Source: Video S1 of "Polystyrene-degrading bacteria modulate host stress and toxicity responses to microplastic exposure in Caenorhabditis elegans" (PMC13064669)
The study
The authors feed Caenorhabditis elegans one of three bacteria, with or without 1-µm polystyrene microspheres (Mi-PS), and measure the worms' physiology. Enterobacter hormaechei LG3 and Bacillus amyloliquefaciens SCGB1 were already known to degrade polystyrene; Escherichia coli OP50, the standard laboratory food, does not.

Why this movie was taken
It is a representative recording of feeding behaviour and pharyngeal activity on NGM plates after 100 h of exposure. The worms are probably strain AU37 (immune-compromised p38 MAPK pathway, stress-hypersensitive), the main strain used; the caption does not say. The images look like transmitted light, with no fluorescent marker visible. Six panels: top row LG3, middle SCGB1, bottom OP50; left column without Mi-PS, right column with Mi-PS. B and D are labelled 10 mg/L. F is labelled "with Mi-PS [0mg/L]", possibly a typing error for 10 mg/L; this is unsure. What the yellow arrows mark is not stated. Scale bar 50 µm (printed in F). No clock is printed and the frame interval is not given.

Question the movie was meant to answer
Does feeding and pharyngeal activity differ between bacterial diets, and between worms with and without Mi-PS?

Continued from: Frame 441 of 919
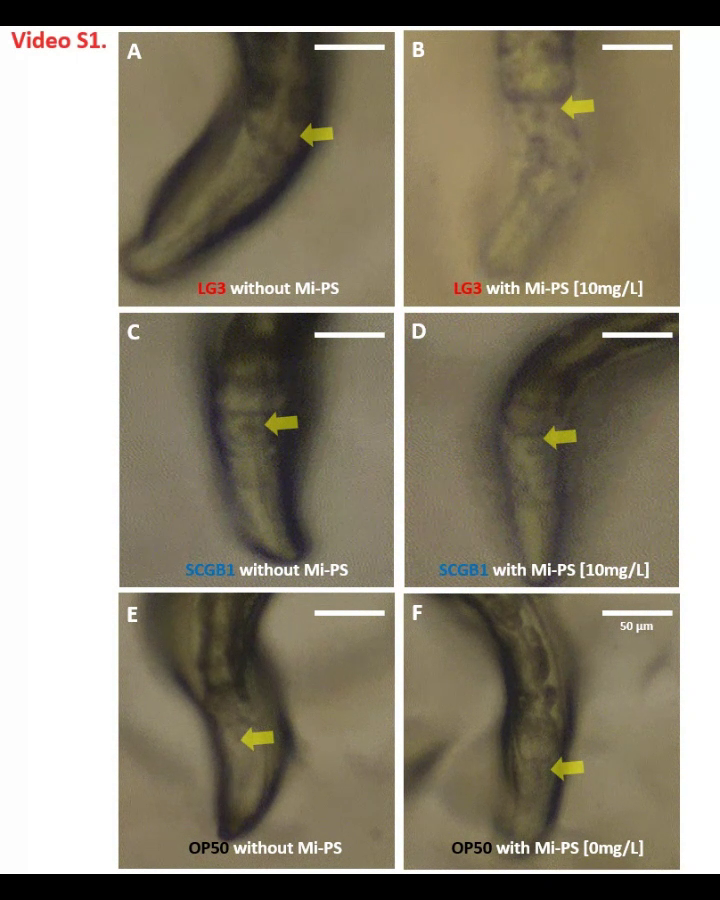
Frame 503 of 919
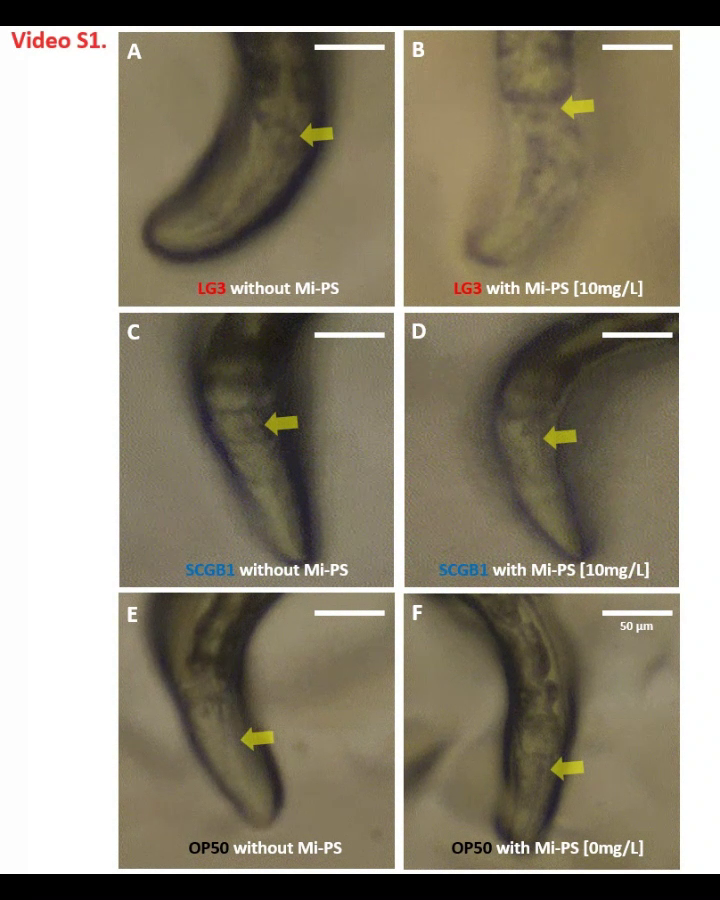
The OP50 worm without beads releases its S-shaped bend as its nose swings across. Opposed head muscles are probably exchanging roles, and the presumed terminal bulb sits at the arrow with the same small central mark. After another shared jump, probably a playback restart, its head advances from the side with the front of the intestine, so the body moves too, and then curls the opposite way. The SCGB1 worm with beads draws back before the jump and pushes its head forward after it, while the one without beads uncurls. This order matches the bend and jump I described up to frames 69 and 113.

The LG3 worm with beads holds its head fairly steady, then flexes its nose tip sideways. It did the same near frames 137 and 319, about 182 frames apart, so this clip also loops, with a period about twice as long.

The OP50 worm with beads barely moves. It creeps forward by several micrometres, then drops back in one step near frame 491. Similar steps came near frames 125, 247 and 369, so its clip probably loops about every 122 frames. No grinder stroke can be separated from head motion, so these frames do not show a feeding difference.

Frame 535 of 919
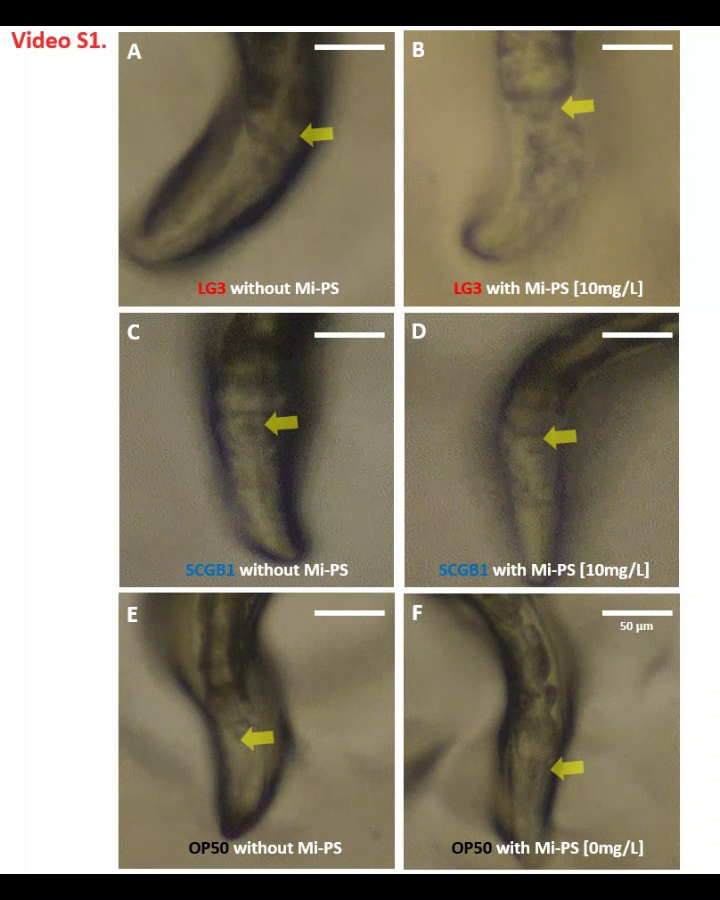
The OP50 worm without beads again bends its head from the nose backward. It uncurls and holds nearly straight, then head muscle on the opposite side probably shortens, quickly flexing the nose before the bend enters the neck and leaves an S-shape. The LG3 worm without beads and the bead-exposed SCGB1 worm extend again, and the SCGB1 worm without beads straightens and hooks its nose. All this matches the bout ending at frame 441, so it is probably the same recording. The presumed grinder marks again pass through lines, a dot under an arc, and a streak with the bend, adding no stroke to count.

The LG3 worm with beads deepens its sideways nose flexion into a hook, much as it did by frame 351. This supports a separate loop about twice as long. The OP50 worm with beads rocks its nose to one side while its intestine creeps forward by only a micrometre or two. This is the first part of its own 122-frame clip again, so its stillness was sampled only briefly and is weak evidence of a bead effect.

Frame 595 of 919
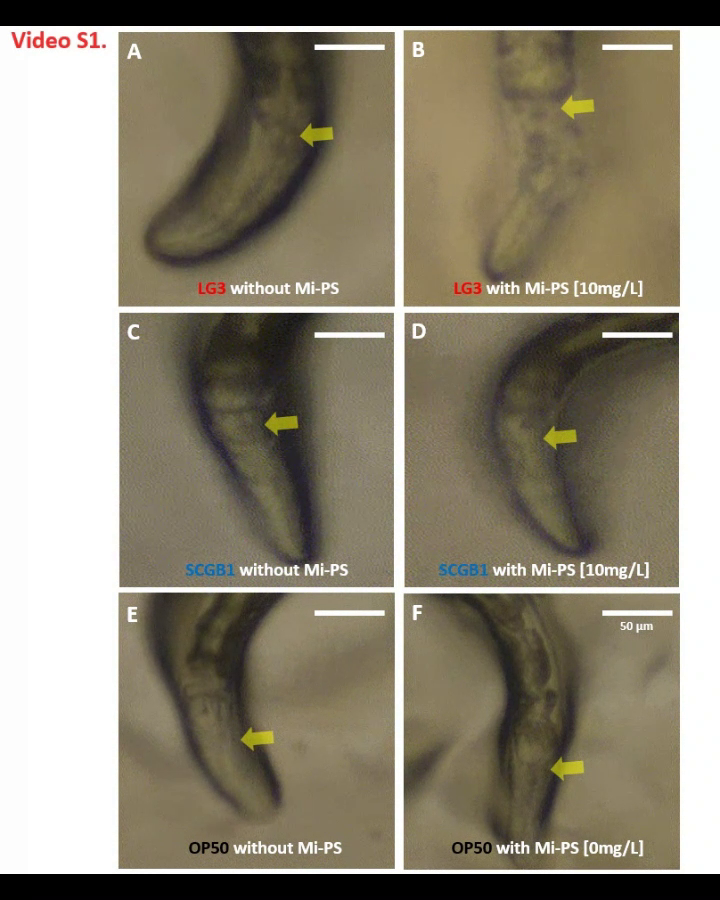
The OP50 worm without beads completes its S-shaped bend, then its nose swings back as opposed head muscles probably exchange roles. The small central mark of the presumed terminal bulb reappears at the arrow, without a visible grinder stroke. All four mobile worms then jump together. Afterwards this worm advances from the side, front of the intestine included, and curls the opposite way, while the bead-exposed SCGB1 worm extends and curls its nose and the SCGB1 worm without beads uncurls. The order matches my notes up to frames 227 and 319, so it is probably the same short recording again, with no new foraging bout.

The LG3 worm with beads loses its nose hook in one step near frame 541, about 24 frames before that jump, then stays nearly straight. The hook was lost in the same way near frames 177 and 359, so this is its own 182-frame clip restarting, not head muscle relaxing. The OP50 worm with beads barely moves. Pumping remains unreadable.

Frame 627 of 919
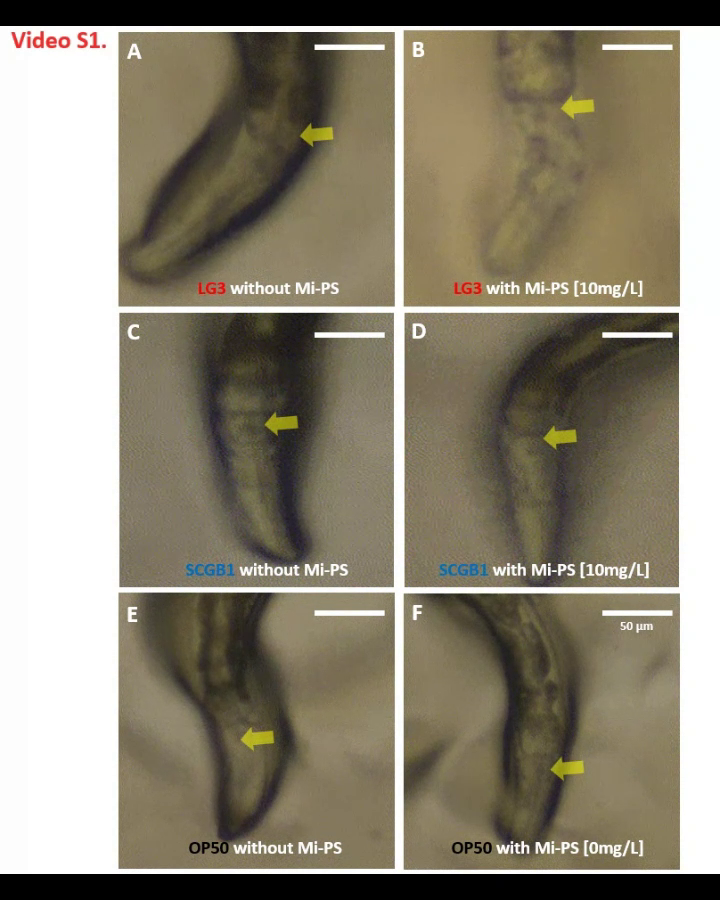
The OP50 worm without beads repeats its nose-first head bend: it uncurls, straightens, then flexes its nose the other way until the neck joins in an S-shape, while the front of the intestine shifts little. Opposed head muscles are probably exchanging roles. Its marks near the arrow again pass from short lines to a dot under an arc and a streak. A pumping grinder should make repeated quick strokes and returns, but this single progression follows the bend, so rolling of the head fits better. The LG3 worm without beads and both SCGB1 worms also repeat their earlier moves, so this is probably the same bout replayed.

The nose of the LG3 worm with beads blurs as it did near frame 441, supporting its longer loop. The OP50 worm with beads steps back by several micrometres near frame 613, after its nose had rocked to one side. That is 122 frames after its last such step, so its clip has its own loop, longer than that of the four mobile worms, and its stillness was sampled only briefly. No pumping difference is readable.

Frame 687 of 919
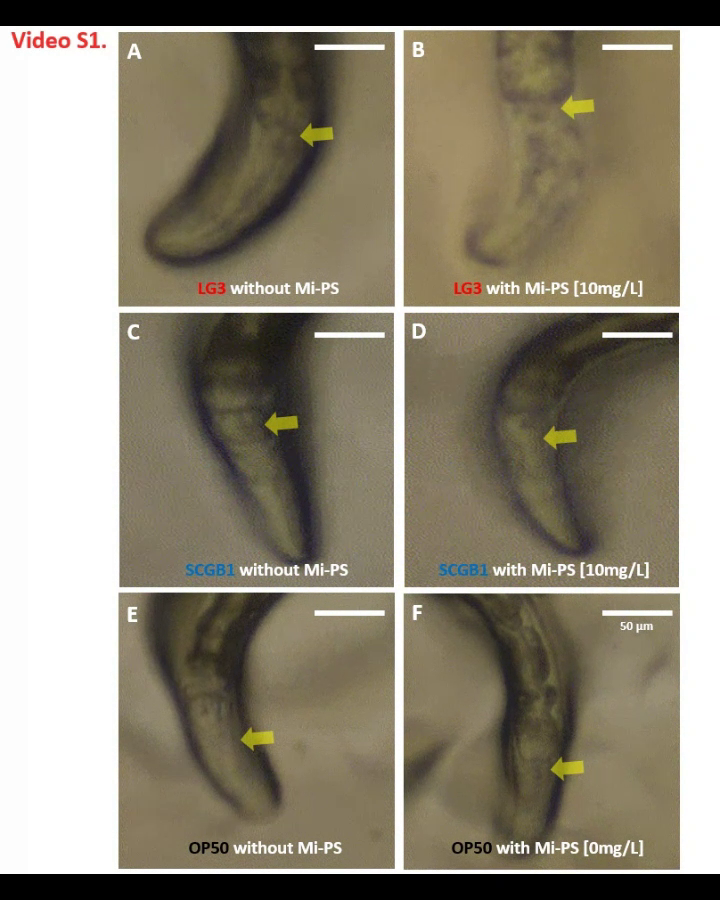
The OP50 worm without beads reverses its S-shaped bend: its nose swings across and its head nearly straightens, probably as opposed head muscles exchange roles. After the shared jump it advances from the side, carrying the front of its intestine along, then curls the opposite way. The SCGB1 worm with beads extends and curls its nose, and the one without beads uncurls. All this repeats the sequence I described up to frame 595, so it is probably no new foraging bout.

The LG3 worm with beads holds still, then flexes its nose tip sideways as it did near frames 319 and 503. This spacing strengthens the case for its own 182-frame loop. The OP50 worm with beads only rocks its nose slightly.

The presumed grinder marks again travel with the head. At 200–300 pumps per minute and real-time playback at 30 frames per second (a guess), one pump would last 6–10 frames. No stroke repeats at that spacing in the steadier bulb of the SCGB1 worm without beads, where the dark centre only blurs and shifts irregularly. Because the true recording speed is unknown and blur could hide small strokes, this does not show that the worm has stopped pumping.

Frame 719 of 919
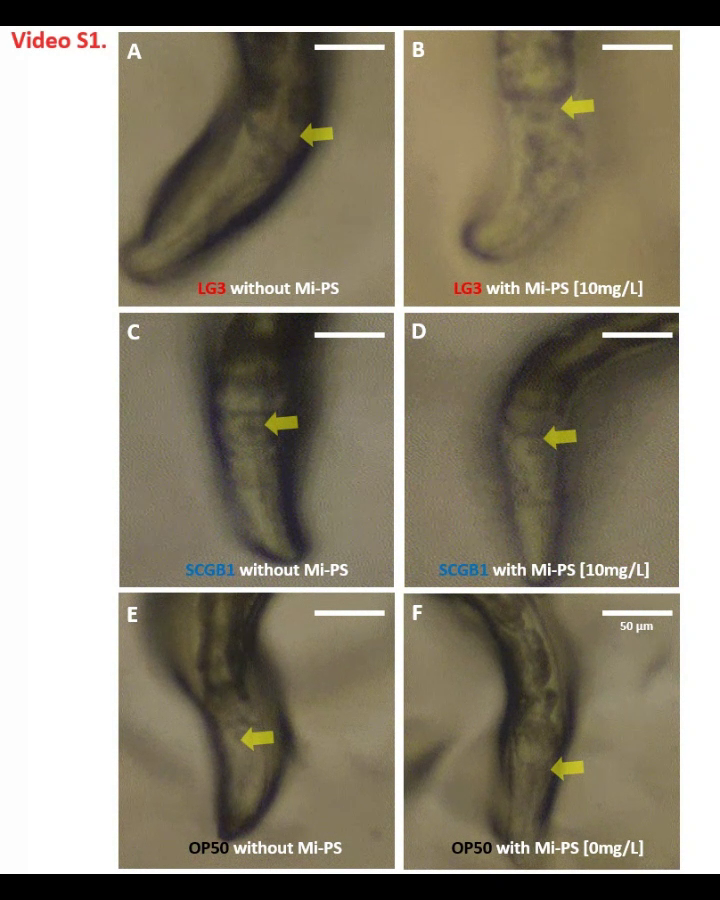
The OP50 worm without beads steers its head from the nose backward: it uncurls and holds nearly straight, then quickly flexes its nose to the opposite side until the neck joins in an S-shape, while the front of its intestine stays nearly in place. Opposed head muscles are probably exchanging roles, but the bout matches the one ending at frame 627, so it is probably replayed. The LG3 worm without beads and both SCGB1 worms repeat their moves too.

In *C. elegans* generally, four separately controlled quadrants of head muscle let the head tilt out of the plane of crawling. Such tilting could explain both the blurring nose tip of the LG3 worm without beads and the presumed grinder marks passing from lines to ring to streak in the OP50 worm, without a pump.

The LG3 worm with beads deepens its nose hook as it did near frame 535, which fits its longer loop. The OP50 worm with beads barely shifts. Pumping remains uncountable.

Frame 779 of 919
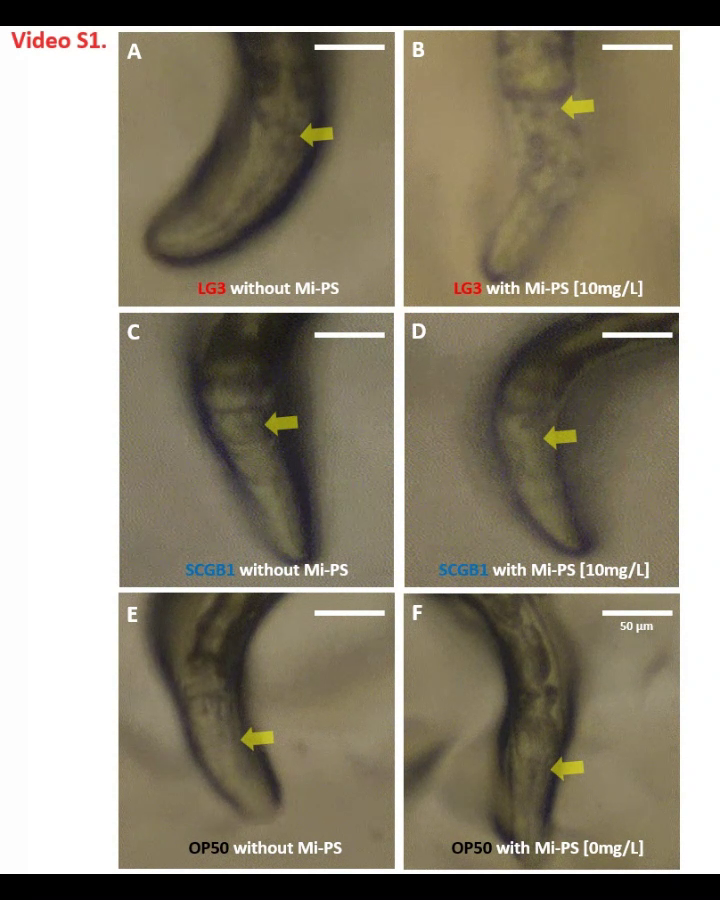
The OP50 worm without beads releases its S-shaped bend: its nose swings across and its head nearly straightens, probably as opposed head muscles exchange roles. After the shared jump, it advances with the front of its intestine, then curls the opposite way. The bead-exposed SCGB1 worm extends and curls its nose, while the SCGB1 worm without beads uncurls. This matches the sequence up to frame 687, so it is probably replay, not new foraging.

In *C. elegans* generally, the pharynx is a separate tube, anchored to the mouth in front and the intestine behind, so body-wall muscle bends and carries it passively. That explains why the OP50 worm's presumed grinder marks reappear just ahead of its intestine and travel with the head, without showing a stroke.

The LG3 worm with beads loses its nose hook well before the jump, as its separate 180-frame loop predicts. The OP50 worm with beads barely moves. Pumping remains unreadable.

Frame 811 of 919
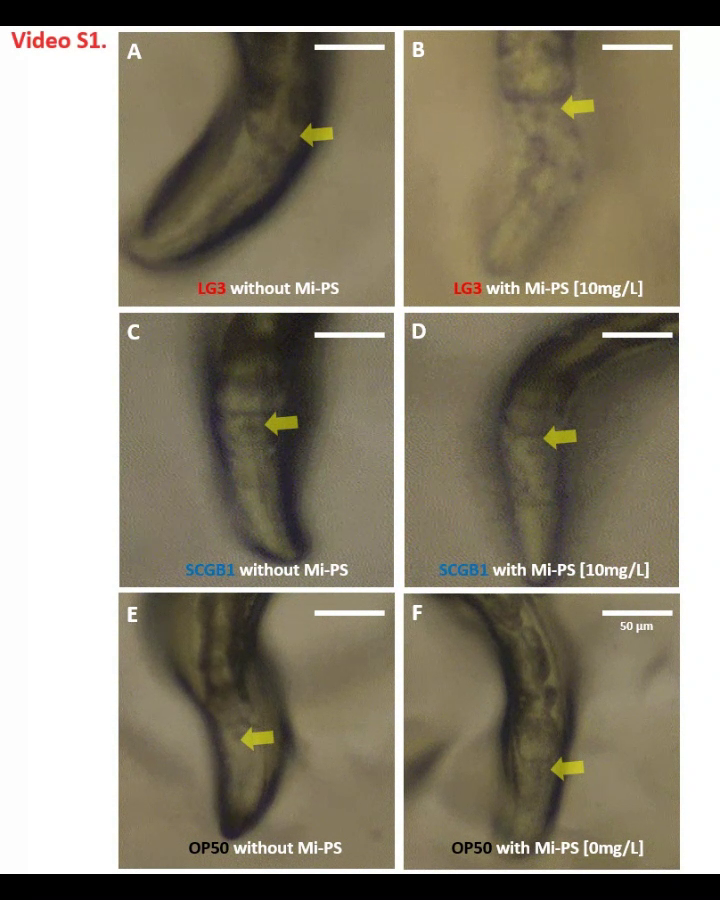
The OP50 worm without beads steers its head in two phases: it uncurls slowly and holds nearly straight, then flexes its nose quickly to the opposite side, until the bend enters the neck and forms an S-shape. The front of its intestine shifts little. In *C. elegans* generally, motor neurons of the forward circuit sense bending just ahead of them and activate muscle behind, which passes a bend backward. Such coupling could link nose to neck here, but the frames show only the order. The bout matches the one ending at frame 719, and the LG3 worm without beads and both SCGB1 worms repeat theirs, so this is probably replay.

The presumed grinder marks again pass from lines through a dot under an arc to a streak as the head bends, giving no countable stroke. The nose of the LG3 worm with beads blurs as near frames 441 and 627, supporting its longer loop. The OP50 worm with beads slowly rocks its nose back across, as it did near frame 441, and this is also where its 122-frame clip should be. No feeding difference is readable.

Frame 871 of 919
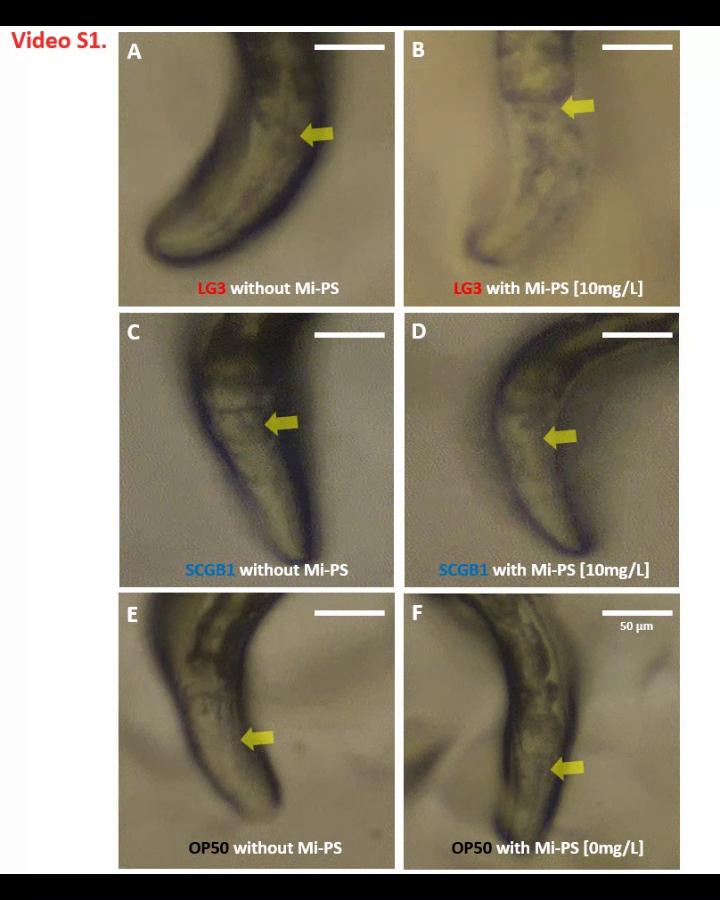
The OP50 worm without beads reverses its S-shaped bend as its nose swings across and its head nearly straightens, probably because opposed head muscles exchange roles. After the shared jump it advances quickly from the side, carrying the front of its intestine with it, then slows as its nose curls the opposite way. The bead-exposed SCGB1 worm extends and curls its nose, and the SCGB1 worm without beads uncurls. The order matches my note up to frame 779, so this is probably replay.

In *C. elegans* generally, pumping can continue during slow forward movement on food, whereas touch or reversal tends to interrupt it. The advance therefore does not argue against feeding. The presumed grinder marks simply reappear ahead of the intestine as it arrives.

The LG3 worm with beads flexes its nose tip sideways, as it did near frame 687, supporting its longer loop. The OP50 worm with beads barely moves. No pumping difference is readable.

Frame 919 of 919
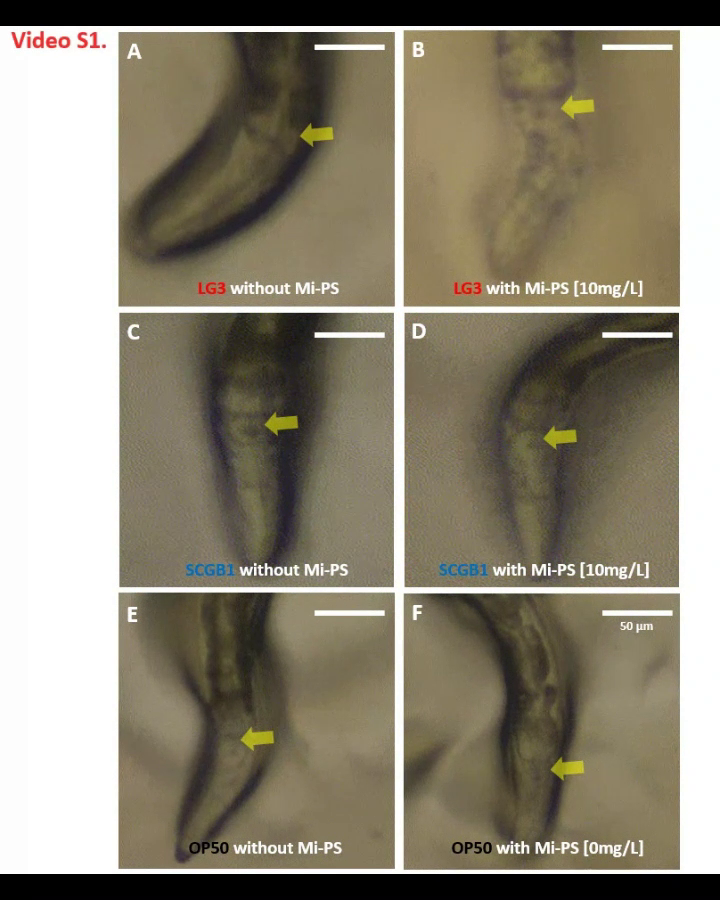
The OP50 worm without beads reverses its head bend one last time. Its head first curls to one side, then the nose flexes quickly the other way, making an S-shape. The bend then spreads into the neck more slowly as the front of the intestine swings into line behind it. Opposed head muscles, followed by neck muscle, probably drive this. Its presumed grinder marks again change from lines to a dot under an arc to a streak as the head bends, then reappear as a small dark dot in a rounded outline just ahead of the arrow, as expected if the terminal bulb rolls or refocuses.

The LG3 worm without beads uncurls, and its nose blurs briefly. The SCGB1 worm without beads makes its brief nose hook, while the bead-exposed one extends. All this matches earlier bouts, so it is probably replay. The LG3 worm with beads loses its hook in one step near frame 905, 182 frames after the last time and with no shared jump, so this is its own clip restarting. The OP50 worm with beads only rocks its nose slightly.

The movie therefore shows head steering in one animal per condition, but it neither reveals nor excludes a pumping difference. Diet and bead effects would need continuous, timed recordings of many worms.

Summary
*C. elegans* feeds with a muscular pharynx: in general, the corpus takes in bacteria, isthmus peristalsis carries them back, and the grinder crushes them (PMC4791602). Separate body-wall muscles steer the head and carry the pharynx passively. This movie shows mostly steering. The OP50 worm without beads advances and curls its head, straightens, then bends quickly the opposite way from nose to neck (clear by frames 69, 441 and 919). The LG3 worm without beads and both SCGB1 worms extend, uncurl or hook their noses, and the SCGB1 worm with beads also draws its head back (frames 185–195). The LG3 worm with beads flexes its nose tip into a hook (frames 137–175 and repeats). The OP50 worm with beads moves least: its nose rocks slowly sideways by about 7 µm and its body creeps forward by a similar distance.

Very little behaviour is recorded. The opening frames are a still, and after about frame 20 all six panels are looped clips. The four mobile worms repeat every 92 frames, with restarts near frames 103, 197, 287 and onward. The LG3 worm with beads repeats every 182 frames (restarts near 177, 359, 541, 723 and 905), and the OP50 worm with beads about every 122 (125, 247, 369 and onward). The abrupt changes of posture at these moments are edits, not reversals or muscle relaxation.

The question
This movie does not answer the question. It neither shows nor excludes a feeding difference between diets or bead treatments. There is no unambiguous grinder stroke, food transport or bead inside a pharynx. The presumed grinder marks in the OP50 worm without beads change with head bending (frames 227–259 and repeats), so they cannot be counted as pumps. In the steadier bulb regions of the SCGB1 worm without beads and the OP50 worm with beads, nothing repeats every 6–10 frames as pumping might if playback is real-time at 30 frames per second. Blur, compression or an unknown recording speed could still hide it.

Head movement shows no consistent bead effect: the SCGB1 worm with beads moves, the LG3 worm flexes its nose, and the OP50 worm stays nearly still. There is one worm per condition, with looped footage and no clock. The OP50 bead panel is printed 0 mg/L, but the companion locomotion movie labels the same condition 10 mg/L, so this is probably a typing error.

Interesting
The OP50 worm without beads bends nose first, then neck (frames 227–259). This may be a bend passing backward along the body or independent head steering. I am confident of the order within this one recorded bout, but not of its cause. Continuous tracking of midline curvature, with calcium imaging of head muscle, would separate them.

That worm's presumed grinder marks pass from short lines through a dot under an arc to a streak as the head bends, then return as a dot (frames 407–471, 913–919). Head rolling or refocusing is more likely than pumping, because the sequence follows the bend and runs once per clip. High-speed imaging of the terminal bulb, or electropharyngeograms in lightly restrained worms, would distinguish them.

The OP50 worm with beads barely moves its head, while the OP50 worm without beads sweeps widely. This could mean quiet feeding, toxicity, individual variation or clip choice; any bead effect is very uncertain. Blinded, timed recordings of many worms, scoring pumping, head bends and fluorescent-bead uptake, would test it.

